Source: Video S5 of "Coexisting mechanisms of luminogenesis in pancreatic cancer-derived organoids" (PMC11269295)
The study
The authors grow branched organoids from mouse pancreatic ductal adenocarcinoma cells (Ptf1a-Cre/+; Kras-G12D/+) in collagen I gels, and use live imaging, staining and drugs to study how solid branches become hollow.

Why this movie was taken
Some organoids form cavities that look poorly translucent ("dark") in bright field. This is one such organoid, filmed live over the period when these cavities form, with no drug treatment mentioned. Single panel: bright field (grey) overlaid with green from 5 µM NucView 488, a caspase-3/7 activity reporter that marks apoptotic cells. No other label is described. Each frame is a summed projection of confocal slices, one every 20 min; the printed clock (hh:mm:ss) runs from 00:00:00 to 20:40:00, 63 frames. Scale bar 100 µm. The organoid has a core and branches embedded in collagen.

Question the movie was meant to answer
Is there caspase activity in the organoid during this period, and if so where is it, and how do its amount and the bright-field appearance change over time?

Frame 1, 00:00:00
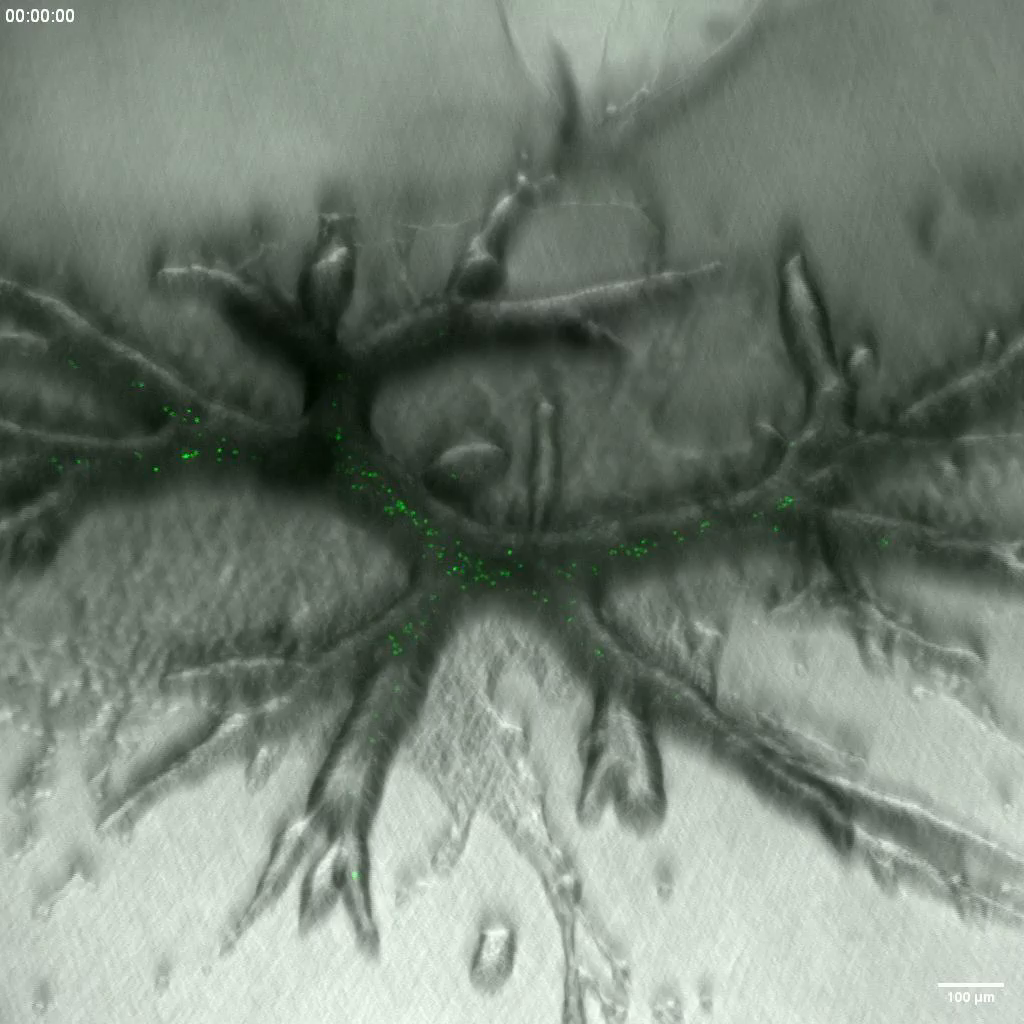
Kras-mutant pancreatic cancer cells have built a branched epithelial organoid here, with a thick core and trunks that taper into finer branches invading the collagen I gel. Such branches start as solid cords, and the question is whether death of inner cells helps hollow them. Cells deep in a cord lack matrix contact and are probably worse supplied with survival signals, oxygen and nutrients, which could trigger apoptosis; alternatively, cells can open a lumen by polarising, secreting fluid and moving apart. NucView 488 probes the first route: active caspase-3/7 cleaves its peptide and frees a dye that binds DNA, so each bright dot probably marks the nucleus, or a nuclear fragment, of a dying cell. Because the dye stays on DNA, the signal reports accumulated deaths as well as new ones.

Apoptosis is already under way but sparse. Labelled cells string along the middle of the core and the proximal trunks, densest where the central trunks meet, while most distal branches and tips are unlabelled, apart from a rare dot near one tip. This fits death in older, thicker tissue, although the summed projection cannot prove the cells are interior. No cavity is evident; the darkness of the core may simply reflect tissue thickness.

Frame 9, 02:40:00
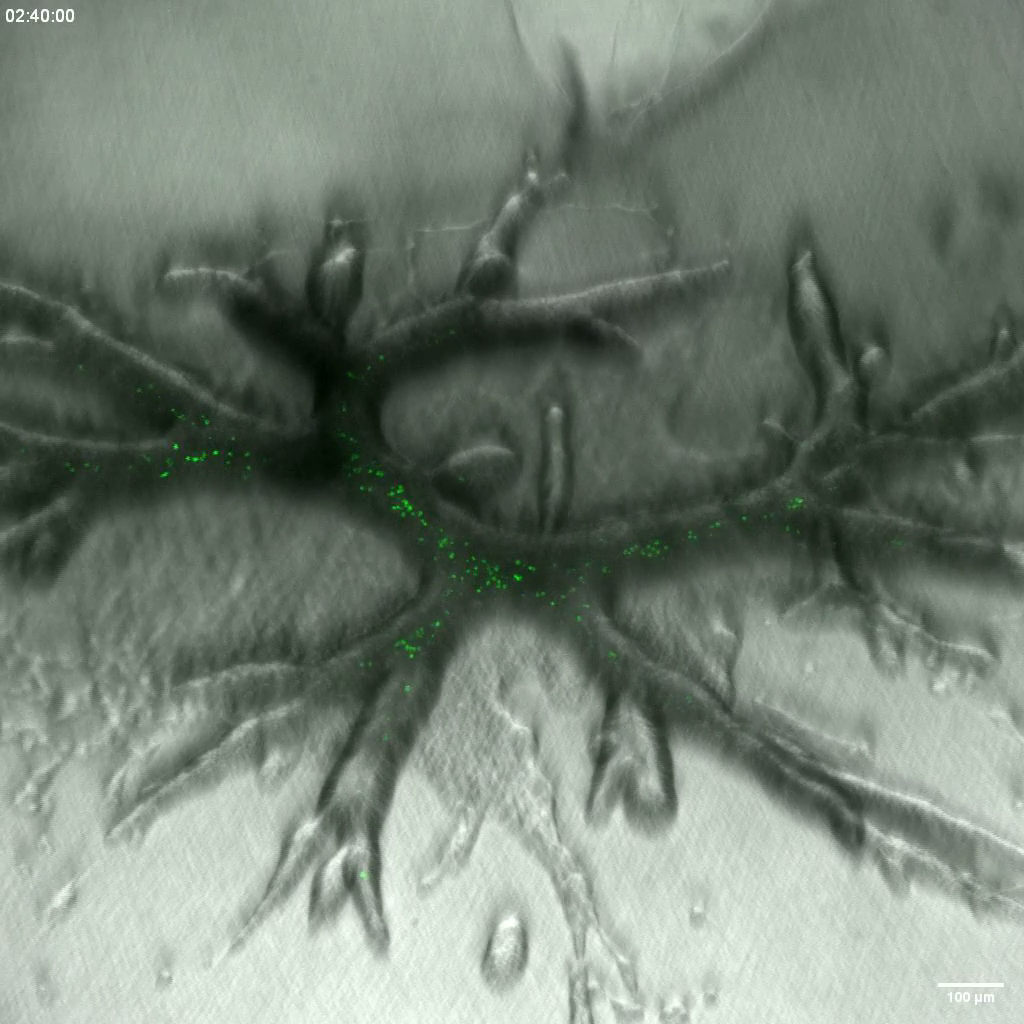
Apoptosis continues in the same central domain and gains cells gradually rather than in a burst. The clusters labelled at the start persist and become denser and brighter along the core, at the base of the lower left trunk and where the left-hand branches converge. A few more labelled nuclei now appear up the dark neck toward the upper trunks. Nearly all distal branches stay unlabelled, and the lone dying cell near a lower tip remains single, so death is not spreading inward from the invading ends.

Persistent dots are expected because the freed dye stays on DNA, and they suggest that corpses are not being cleared quickly. Continued dye penetration into thick tissue could also account for part of the early rise. The restriction to the core and proximal trunks still fits a local stress or loss of survival signals in older, thicker tissue. The branches keep their shape and no cavity has opened, so caspase activity is present before any visible hollowing here.

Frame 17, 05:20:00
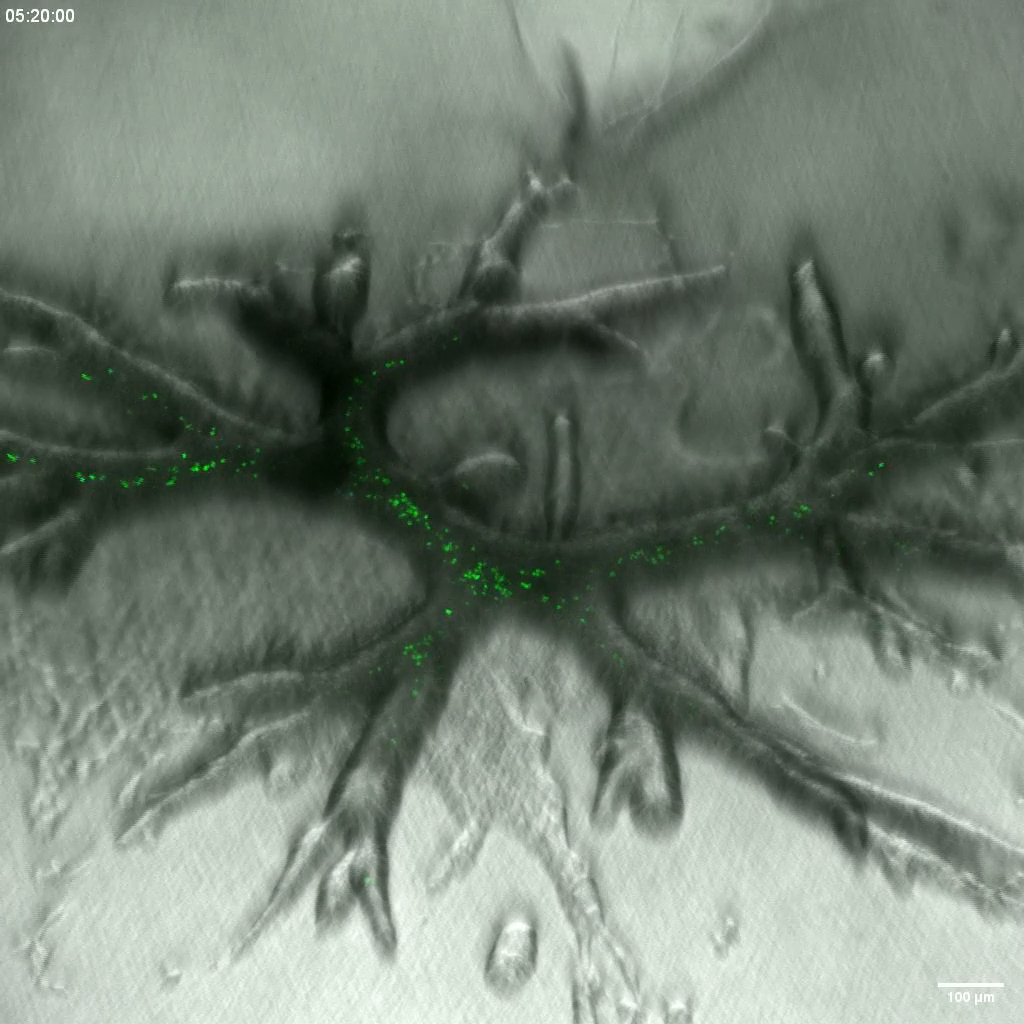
Apoptosis is extending along the organoid's existing trunks while the core keeps adding dying cells, still gradually and without a burst. The clearest gain is in the left-hand branches, where faint or absent NucView signal has become a broken line of bright nuclei running outward along the cord; a slight shift of the tissue into view could explain only the outermost group. More labelled nuclei also follow the curved neck into the upper trunk, and a few now lie beyond the right-hand branch point. In the core, cells merge into denser clusters, so new deaths probably occur beside old ones.

The cluster at the base of the lower left trunk barely grows, and the lone tip cell fades, through clearance or a change in focus. Death is therefore uneven between trunks, probably reflecting local thickness or age. The single-file pattern fits death along the cord's axis, but no cavity or distinct new dark region is yet visible.

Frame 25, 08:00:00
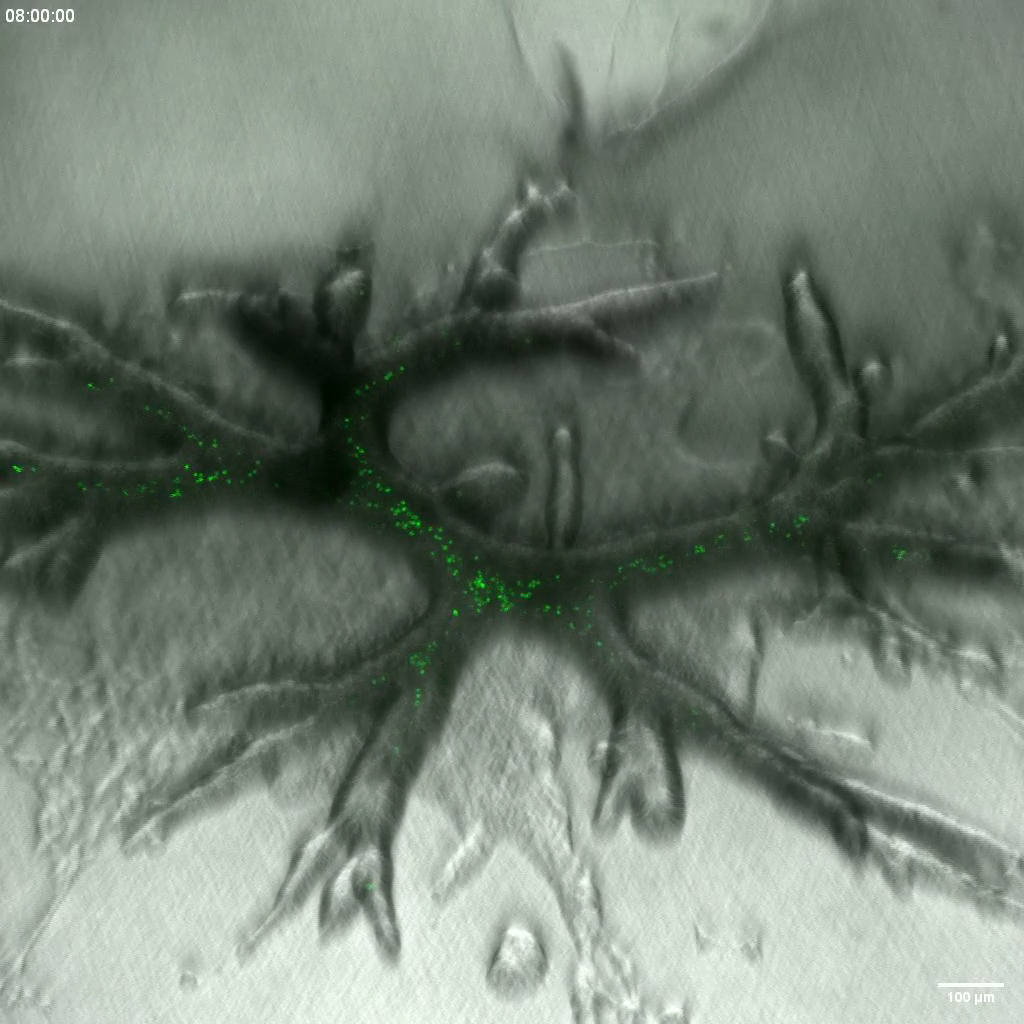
Apoptosis is now mostly filling in the territory it already occupies, with only short extensions and little change in the total signal since 05:20, so inner-cell death looks like a slow, asynchronous process rather than a wave sweeping out to the tips. Labelled nuclei thicken along the core and the curved neck, a short file reaches a little further down the lower left trunk, and a small cluster brightens in one right-hand branch. Elsewhere the signal turns over: the outer line in the left-hand branches dims and breaks up while cells nearer its junction stay labelled, and a few nuclei beyond the right-hand branch point fade. Fragmentation and loss of corpses could explain this, as could dead cells leaving the imaged depth, since the organoid drifts slightly.

The lone cell near the lower tip is still labelled, so my suggestion that it was being cleared was premature. No translucent cavity has opened, but the tissue is losing light. The core axis is roughly a tenth darker than at the start while the nearby gel is unchanged, and just beyond the cluster in the right-hand branch an unlabelled stretch of cord is becoming a distinct dark segment. Packed debris or simple thickening could each do this.

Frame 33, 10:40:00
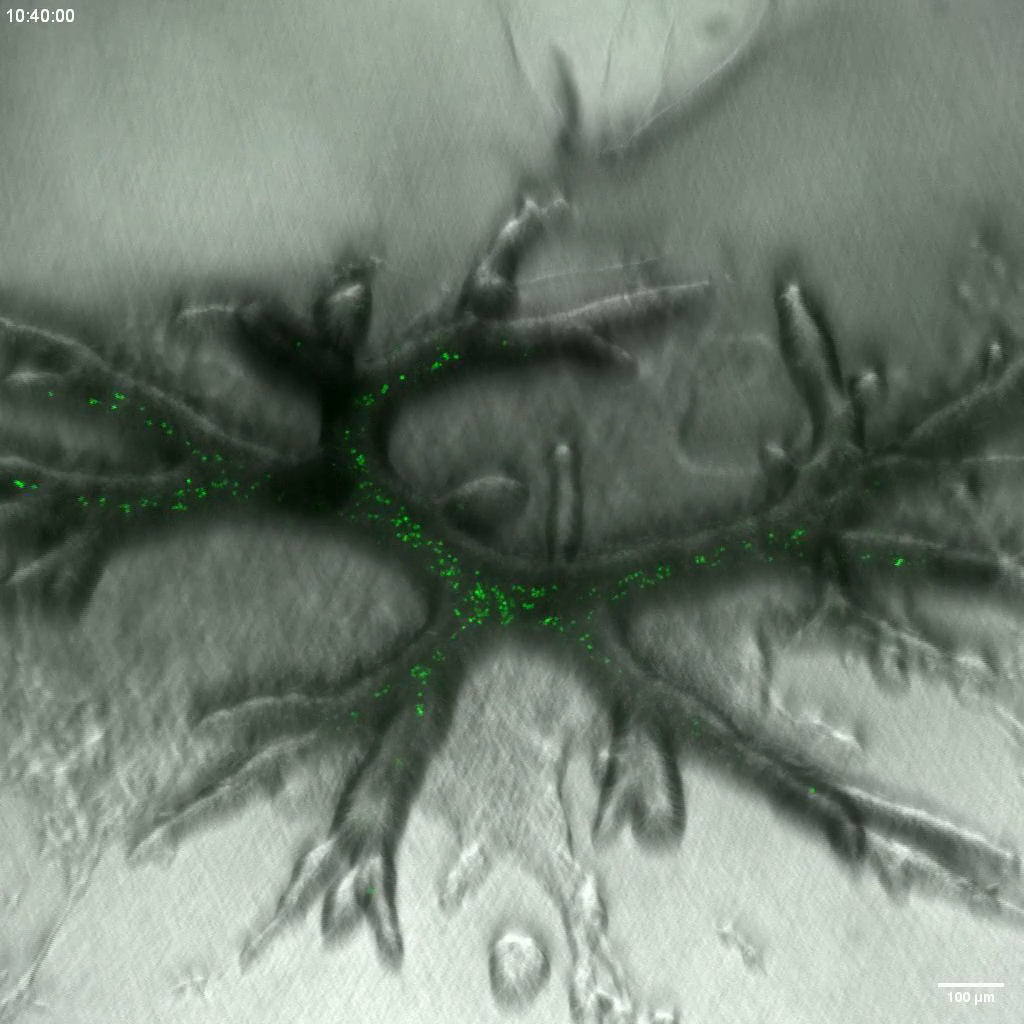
Apoptosis is again pushing outward along existing cords while the core stays the main site of death. The clearest gain is in the upper trunk: beyond the curved neck, where signal was faint, a tight group of nuclei brightens from about 09:40 and is still bright an hour later, so several neighbouring cells probably activated caspase within an hour or so. Labelled cells also thicken the file at the base of the lower right trunk, and a single one appears much further along it, separated by unlabelled tissue. Such isolated deaths argue against simple cell-to-cell spread and fit local stress within each cord.

In the left-hand branches the upper cord regains a clear line of nuclei, while the lower cord recovers only slightly. The upper cord's return fits fresh deaths or a changed depth better than corpse loss, which remains possible in the lower one. Drift may contribute to other gains too. Most tips remain unlabelled. The core axis is now about a fifth darker than at the start, and the dark left hub and the dark segment in the right-hand branch have both deepened, although the gel below the core has not dimmed. Poor translucency is therefore building alongside the caspase signal, but no open cavity is resolved.

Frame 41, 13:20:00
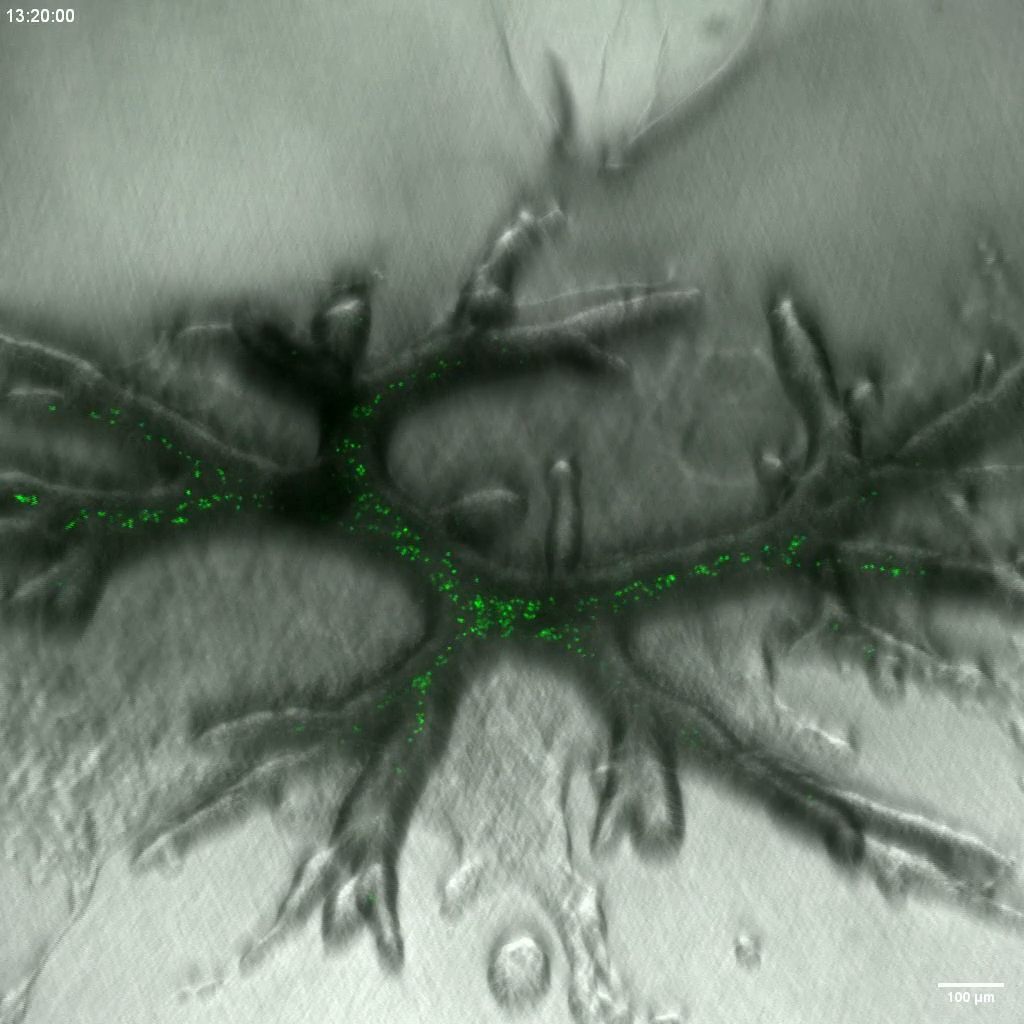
Apoptosis keeps building along the core and is now consolidating in the right-hand trunk, where scattered labelled nuclei have become a nearly continuous file up to the branch point and the signal has about doubled. Beyond it, several more cells label along one branch and a few faint ones appear in neighbouring branches, so death is reaching younger cords on this side while their tips stay largely unlabelled. The lower cord of the left-hand branches also fills in. With the core denser as well, the gain probably reflects continuing asynchronous deaths along the cord axes, with corpses retained.

Signal falls elsewhere: the tight group in the upper trunk dims to a sparse line, the outer line of the upper left-hand branch weakens, and the isolated cell along the lower right trunk nearly disappears. Corpse breakdown or drift out of the imaged depth could explain these losses.

Trunk outlines hold and no open cavity is resolved. In the right-hand branch, however, the file of dying cells now ends at the sharp edge of the darkened segment, which itself carries almost no label. That segment could hold older debris that no longer fluoresces or hides its dye, or it could be a cord thickening or turning along the optical axis.

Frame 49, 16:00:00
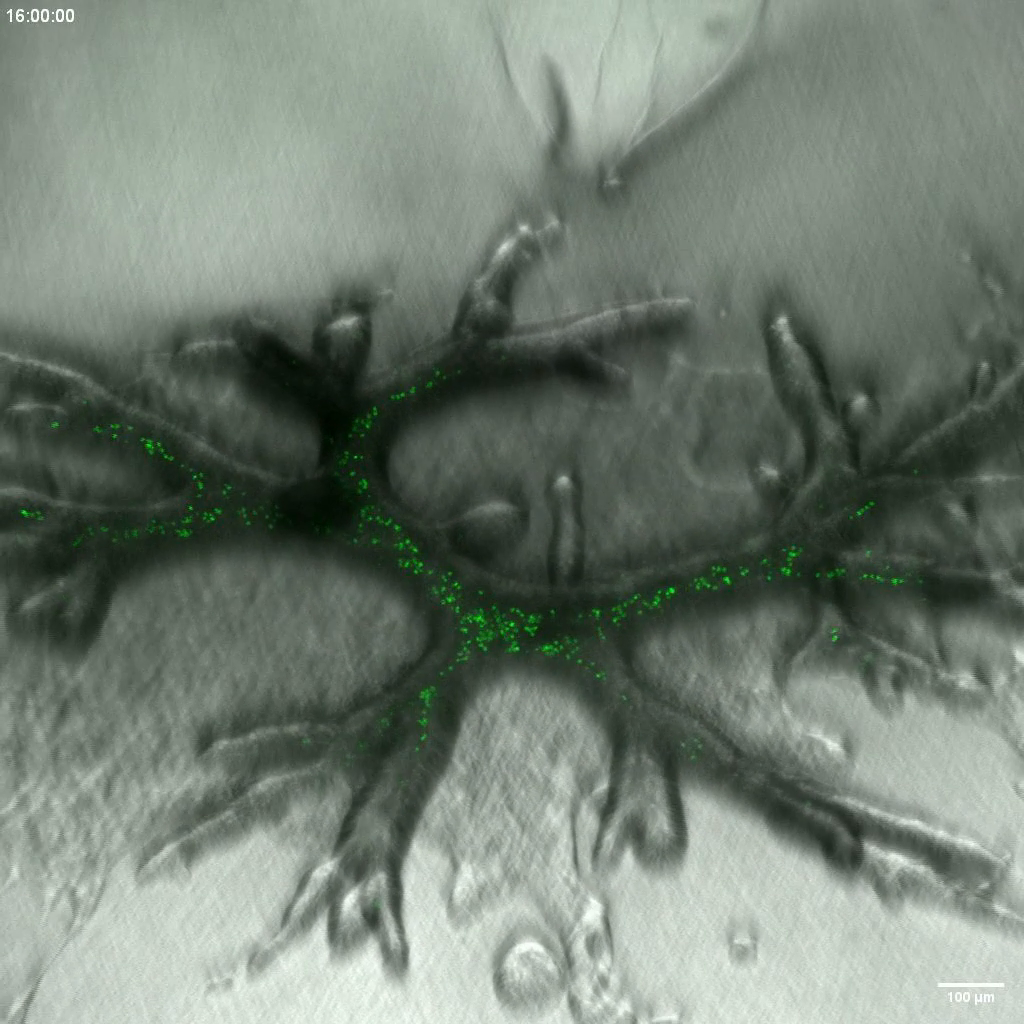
Cell death picks up in the places already dying, while new foci outside them stay small and patchy. The right-hand trunk gains most, its signal rising by more than half as the file of nuclei thickens and bridges the branch point, and the core gains by nearly a third. The curved neck fills too, whereas the base of the lower left trunk does not grow. Further out, a short file lengthens in one right-hand branch, a cluster brightens in a side branch below it, and a few more cells label along the proximal lower right trunk. These separate foci again suggest local triggers within each cord, with most tips still unlabelled.

In the left-hand branches, a tight cluster lights up in the upper cord from about 14:40, where only scattered dim nuclei lay before, so neighbouring cells there probably died close together in time. The lower cord dims over the same period; as the organoid shifts, changing depth could explain that loss as well as clearance. The lone tip cell, which has dimmed slowly since the start, is now barely visible.

The core axis is about a quarter darker than at the start. Retained corpses plus new deaths could produce this, but no open cavity can be seen.

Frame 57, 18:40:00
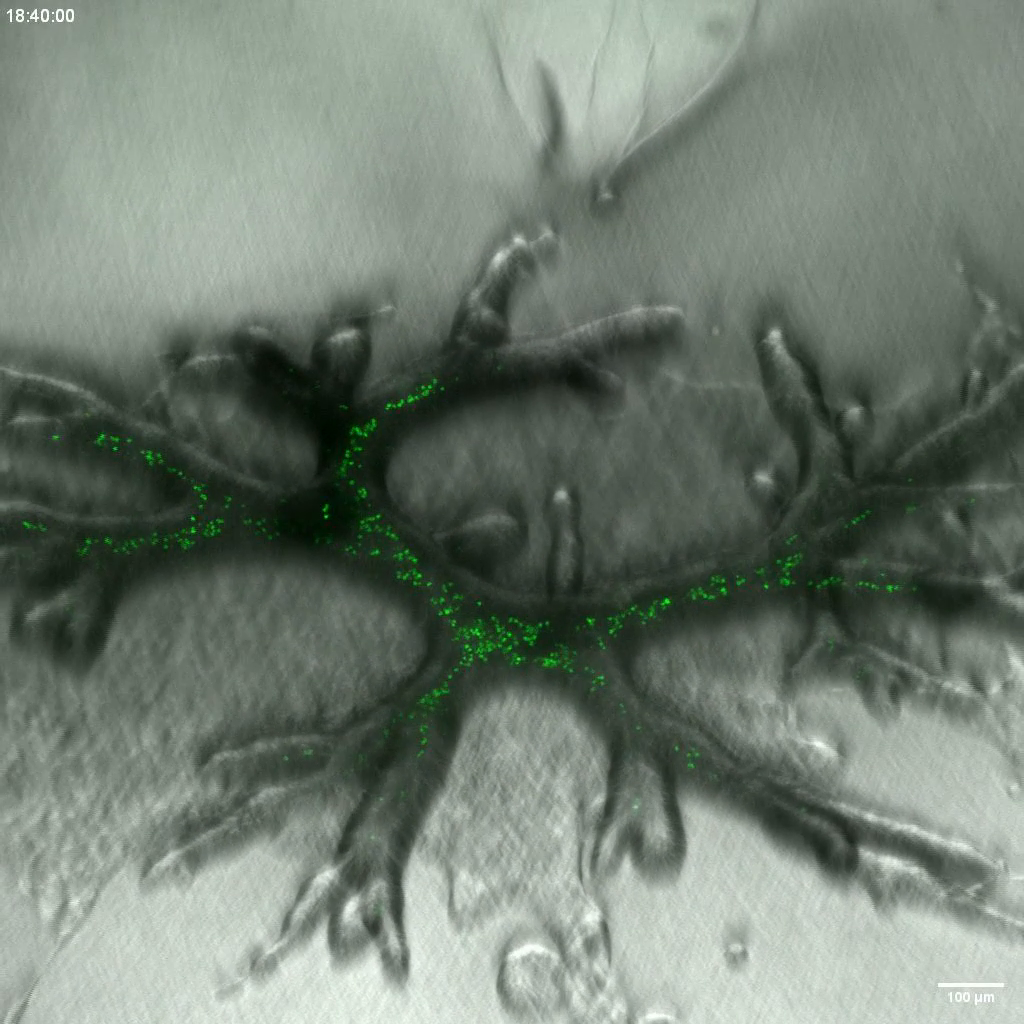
Apoptosis continues to accumulate along the cord axes, joining scattered foci into more continuous files. Labelled nuclei thicken through the curved neck and form a tight file in the upper trunk again, building over about two hours, while the base of the lower left trunk now links more densely to the core. In the left-hand branches the lower cord fills in again while the upper one stays bright. Both are now well labelled together, so new deaths probably contribute alongside any change in sampled depth.

Around 18:20 a pair of nuclei lights up inside the dark left hub, where only a single nucleus had flickered, near 16:40. Cells there may have just activated caspase, though such opaque tissue could also hide earlier deaths. A small cluster brightens along the lower right trunk and a few isolated cells label in lower branches, while the cluster in the right-hand side branch fades.

The upper trunk's recovery makes corpse breakdown a weaker explanation for its earlier dimming. No open cavity is resolved, but darkening has spread beyond the labelled axis: the proximal lower left trunk, little changed until about 08:00, is now roughly a fifth darker, which dying cells, thickening or both could cause.

